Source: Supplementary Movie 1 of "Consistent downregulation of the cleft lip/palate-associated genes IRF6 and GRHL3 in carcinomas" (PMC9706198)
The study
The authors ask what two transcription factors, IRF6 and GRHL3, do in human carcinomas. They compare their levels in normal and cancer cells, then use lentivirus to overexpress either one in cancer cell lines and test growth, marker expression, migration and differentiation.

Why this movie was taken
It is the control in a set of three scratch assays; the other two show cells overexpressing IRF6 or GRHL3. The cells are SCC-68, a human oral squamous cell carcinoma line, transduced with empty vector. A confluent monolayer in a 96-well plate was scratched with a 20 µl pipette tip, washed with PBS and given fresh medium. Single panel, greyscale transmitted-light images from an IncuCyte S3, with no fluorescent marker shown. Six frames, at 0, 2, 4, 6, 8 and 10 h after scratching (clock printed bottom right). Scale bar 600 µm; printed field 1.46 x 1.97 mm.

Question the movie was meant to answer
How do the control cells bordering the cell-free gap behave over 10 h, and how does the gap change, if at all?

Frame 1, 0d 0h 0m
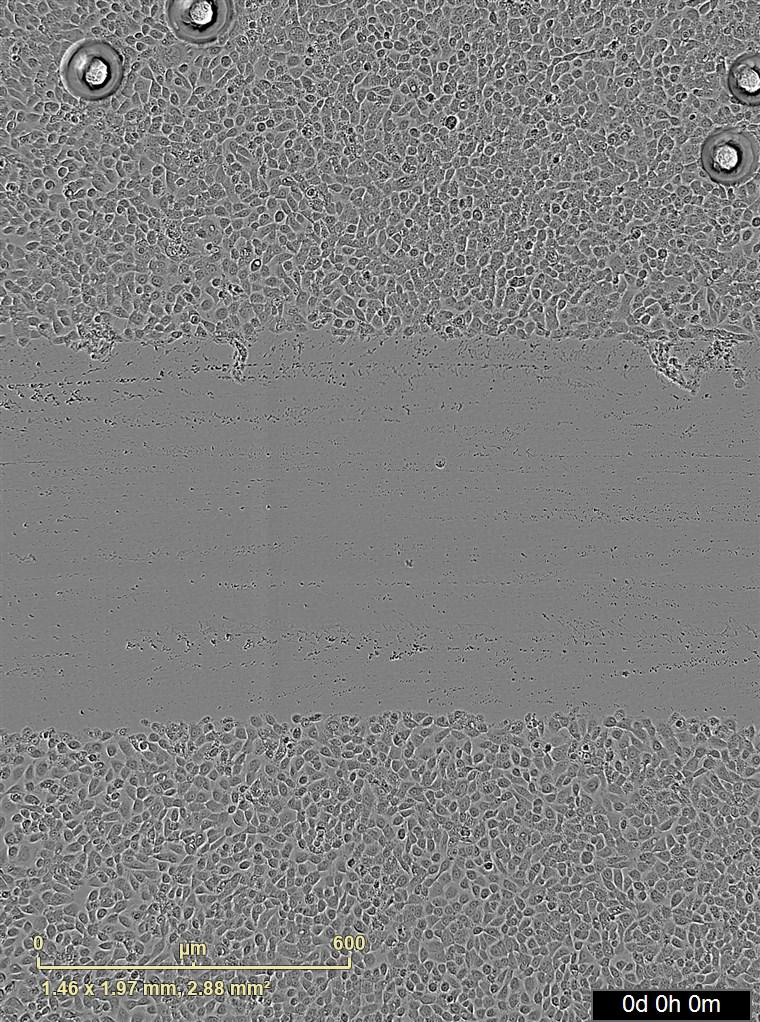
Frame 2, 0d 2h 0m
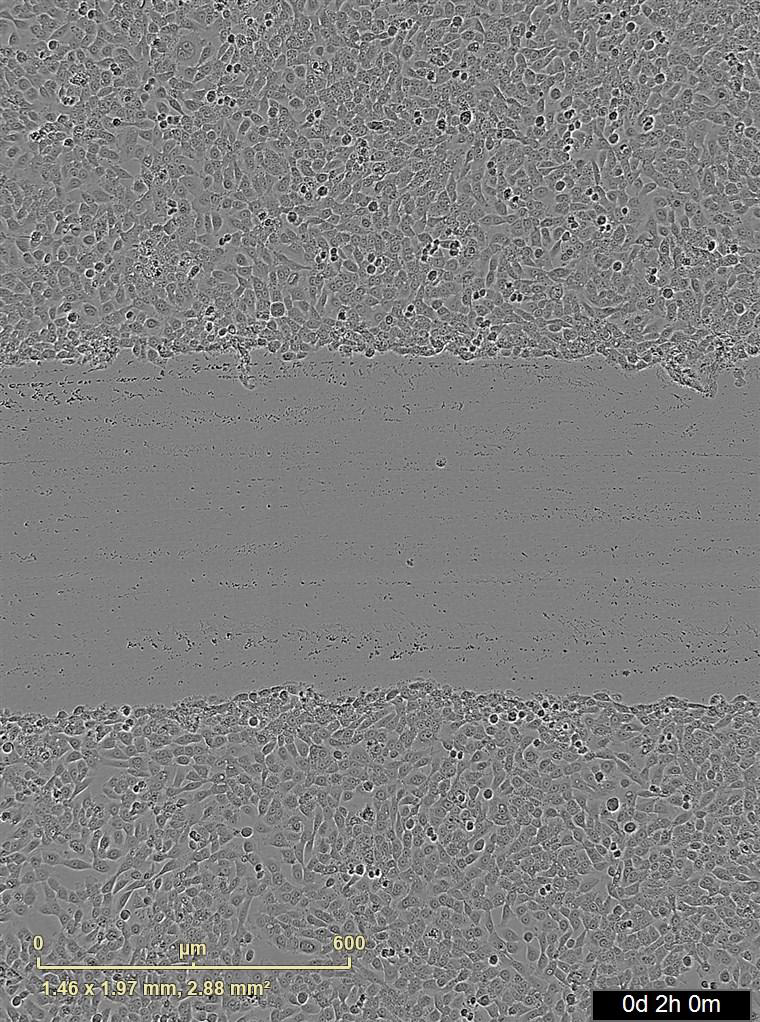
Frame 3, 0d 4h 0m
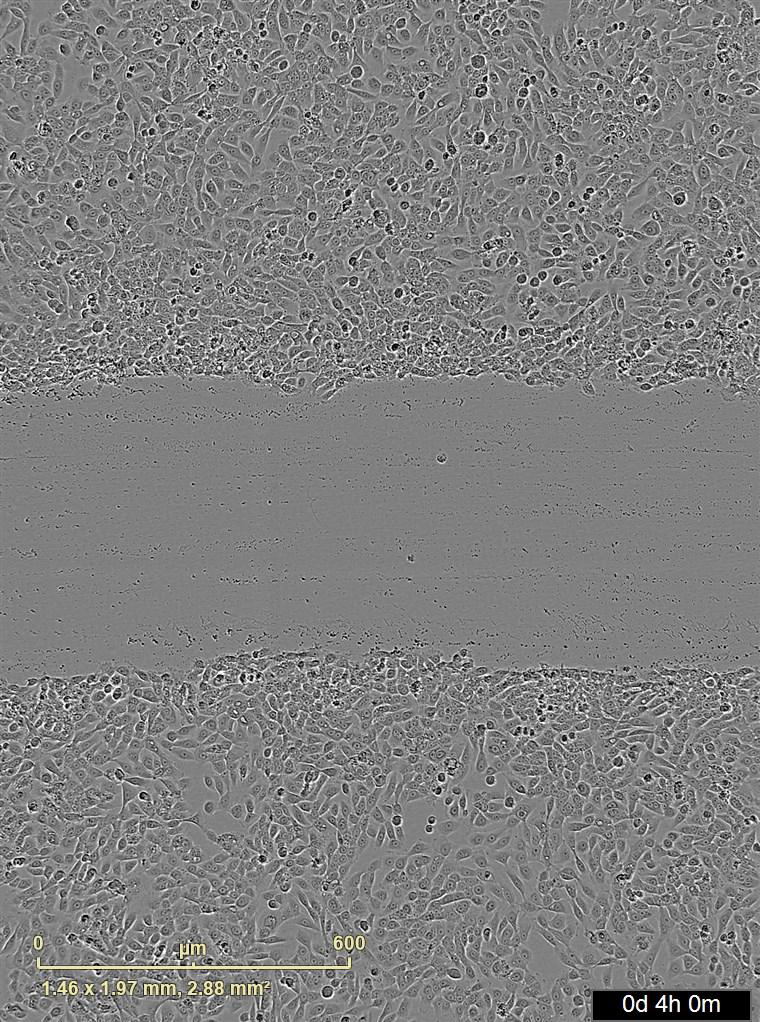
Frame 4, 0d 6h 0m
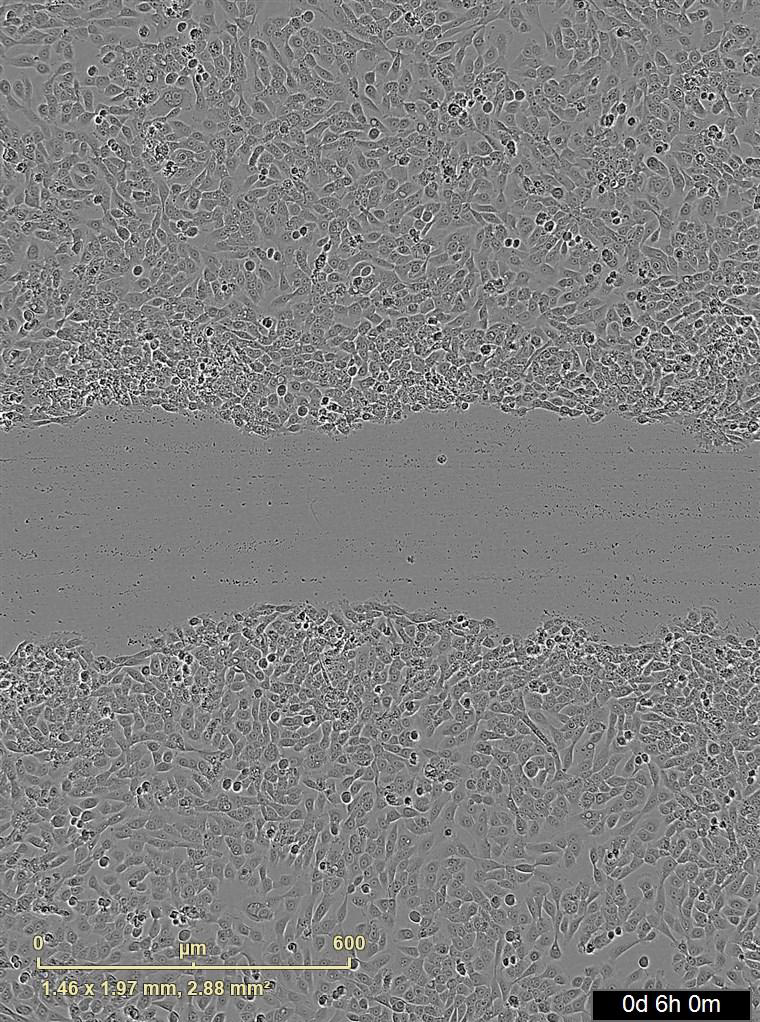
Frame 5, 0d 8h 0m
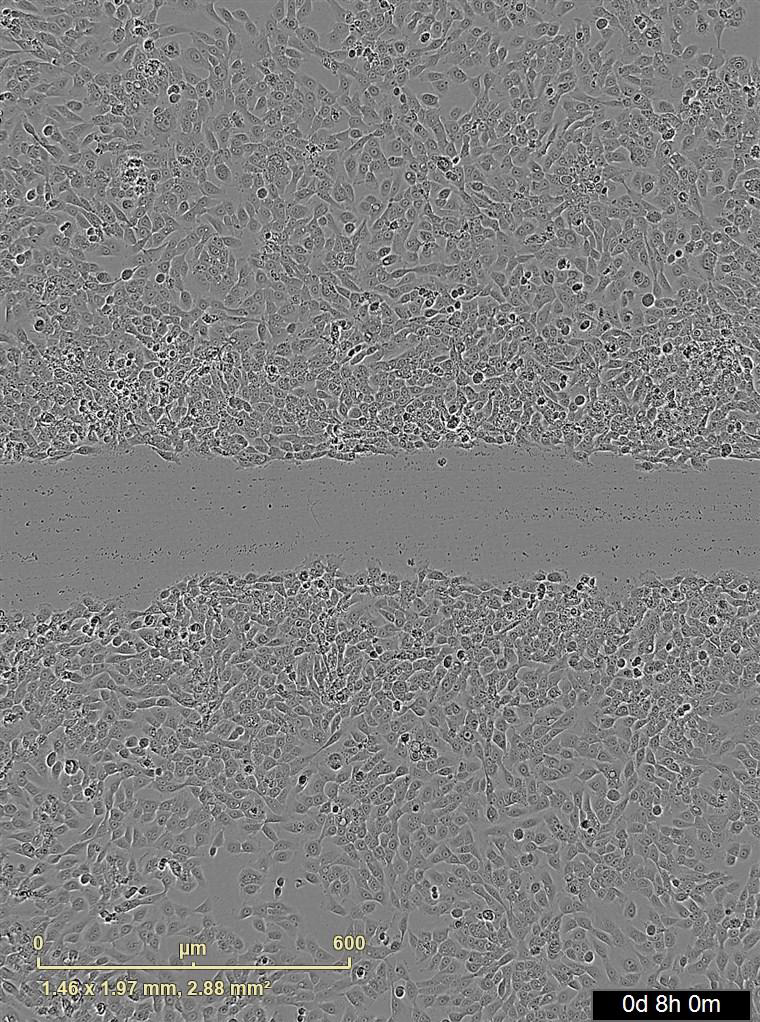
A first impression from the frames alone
Field-wide change from packed polygons to flattened, loosened cells while the margins have hardly moved. At 0 h the sheet is compact polygons; by 2 h cells are flatter or longer and thin patches have opened, with no visible fade away from the wound. The gap has closed by only about a tenth, so the sheet has gained only a few percent in area. A mechanical pull spreading from the edge would be expected to leave a gradient. The timing fits a sheet-wide trigger such as PBS washing (brief calcium loss weakening cadherin contacts), fresh serum or growth factors, recovery from handling, or a fast signal from the wound that had already crossed the field. If handling causes it, much of the later motility may not be a wound response.

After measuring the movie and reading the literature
Whole cell sheet loosens within two hours
In all three filmed wells of a mouth-cancer cell sheet, cells across the field, not just those by the wound, look flatter and less tightly packed two hours after scratching, washing and fresh medium, but the films cannot tell whether the handling or a fast signal from the wound caused it.

What cannot be tested comes first: every well was scratched, washed in PBS and given fresh medium together, and there is no washed, unscratched well, no frame before the scratch and nothing between 0 and 2 h. The cause is therefore inferred.

What is seen: at 0 h the SCC-68 sheet is a pavement of small, bright-bordered cells. At 2 h cells across the field look flatter, many are longer and small thin or empty patches have opened, although the gap has lost only 11% of its area. More than 150 um from the margins, local contrast, a proxy for cell height, falls on 6 of 6 wound sides in 3 of 3 movies and in 282 of 342 tiles. It is not focus, blur or dimming.

The drop has no distance trend: pooled slope 0.003 +- 0.008 per 100 um. A planted fade from the wound is detected easily in the pooled data, though in only 3 of 6 single sides. The first reader missed that the outermost 100 um does the opposite, gaining contrast on 6 of 6 sides while its density changes little. Loosening inside and crowding at the margin overlap.

Against a quick, finished event: patches cover under 1% of the control interior at 2 h and continue to grow, and control cells elongate more from 2 to 4 h than before. Contrast levels off after 2 h in two of three movies only. Cell spacing from the power spectrum did not increase, and blob counts depend on threshold.

The pattern argues against a pull still travelling inward at 2 h; published HGF waves start at the front. It does not separate handling (about 50%) from a fast chemical wound signal (about 30%). SCC-68's listed medium is serum-free with EGF, so fresh serum is unlikely; renewed growth factor, brief calcium loss and rewarming stay open.

The paper's Figure 3F measures gap closure only; Figure 4 and the supplement passages read do not show this change. The posted movies close alike at 2 h (11, 13, 11%), unlike the plotted means, one well each.

Nearest known: starved HaCaT sheets restimulated with serum or EGF move without a wound (PMC6131553). Left as new is a uniform early change in three wells of one carcinoma line in ordinary medium. It is mainly a caution for scratch assays, and a washed, unscratched well would decide it.

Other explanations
(1) Fast diffusible wound signal (ATP, calcium, EGFR ligand) that had crossed the field by 2 h: about 30%. For: fits uniform response; scratch raises EGFR phosphorylation in keratinocytes (PMC7013594, abstract only). Against: medium exchanged after scratching; no remaining fade. Not excluded. (2) Mechanical release or a wave from the edge: about 12%. Against: in published HGF/SF scratch assays front cells spread first and waves run backward, while here the margin stays dense and no gradient is seen at 2 h. For: a wave that finished before 2 h is not excluded; some later steps show distance trends, of both signs (IRF6 -0.031, GRHL3 -0.032 then +0.031 per 100 um). (3) Focus, meniscus or display alone: about 3%; against by debris, blur and dimming tests. (4) Cell loss as main cause: about 5%; total blobs in the sheet fall 6-10% in most settings but 14-26% at the strict threshold in the control and IRF6 movies, so some loss is possible.

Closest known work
Nearest: PMC6131553 (opened). Confluent HaCaT keratinocytes, starved then restimulated with serum or EGF medium, move across the whole sheet with no wound edge, EGFR-dependent. Same: medium alone can set off a field-wide response in a packed keratinocyte sheet. Differs: 2-3 days starvation, slower onset, cohesive flow, no scratch. PMC9371707 (opened): serum restimulation of quiescent HaCaT gives tension within about 20 min, actin remodelling within 3 h, displacement at 5-8 h; differs by starvation and cohesive flow. PMC12866692 (opened): EGF unjams HaCaT and A431 sheets; differs by starvation, high EGF and a delay of hours. PMC3435317 (opened): HGF/SF scratch assay; distant cells end up larger and sparser than front cells, as here, but only later and after the front. PMC4109844 (opened): backward-propagating waves from the wound, the opposite order. Left as new: the uniform 0-2 h change with a dense 100 um margin in 3 SCC-68 scratch wells in ordinary medium; no cause.

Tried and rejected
Focus loss: rejected by debris sharpness and blur test. Display contrast: dimming frame 1 by 15% does not make patches. Front-loading as a general claim: dropped, since patches and control elongation keep rising after 2 h and IRF6 contrast keeps falling. Power-spectrum cell spacing: centroid went 8.77 to 8.47 um, the wrong way for larger spacing, probably set by fine granules. Blob counts: threshold-dependent, rough support only. Gradient test on single sides: underpowered in 3 of 6. Gap mask failed at frame 6 of the control and that frame was not used. Literature searches found no wash-only or rewarming scratch control.

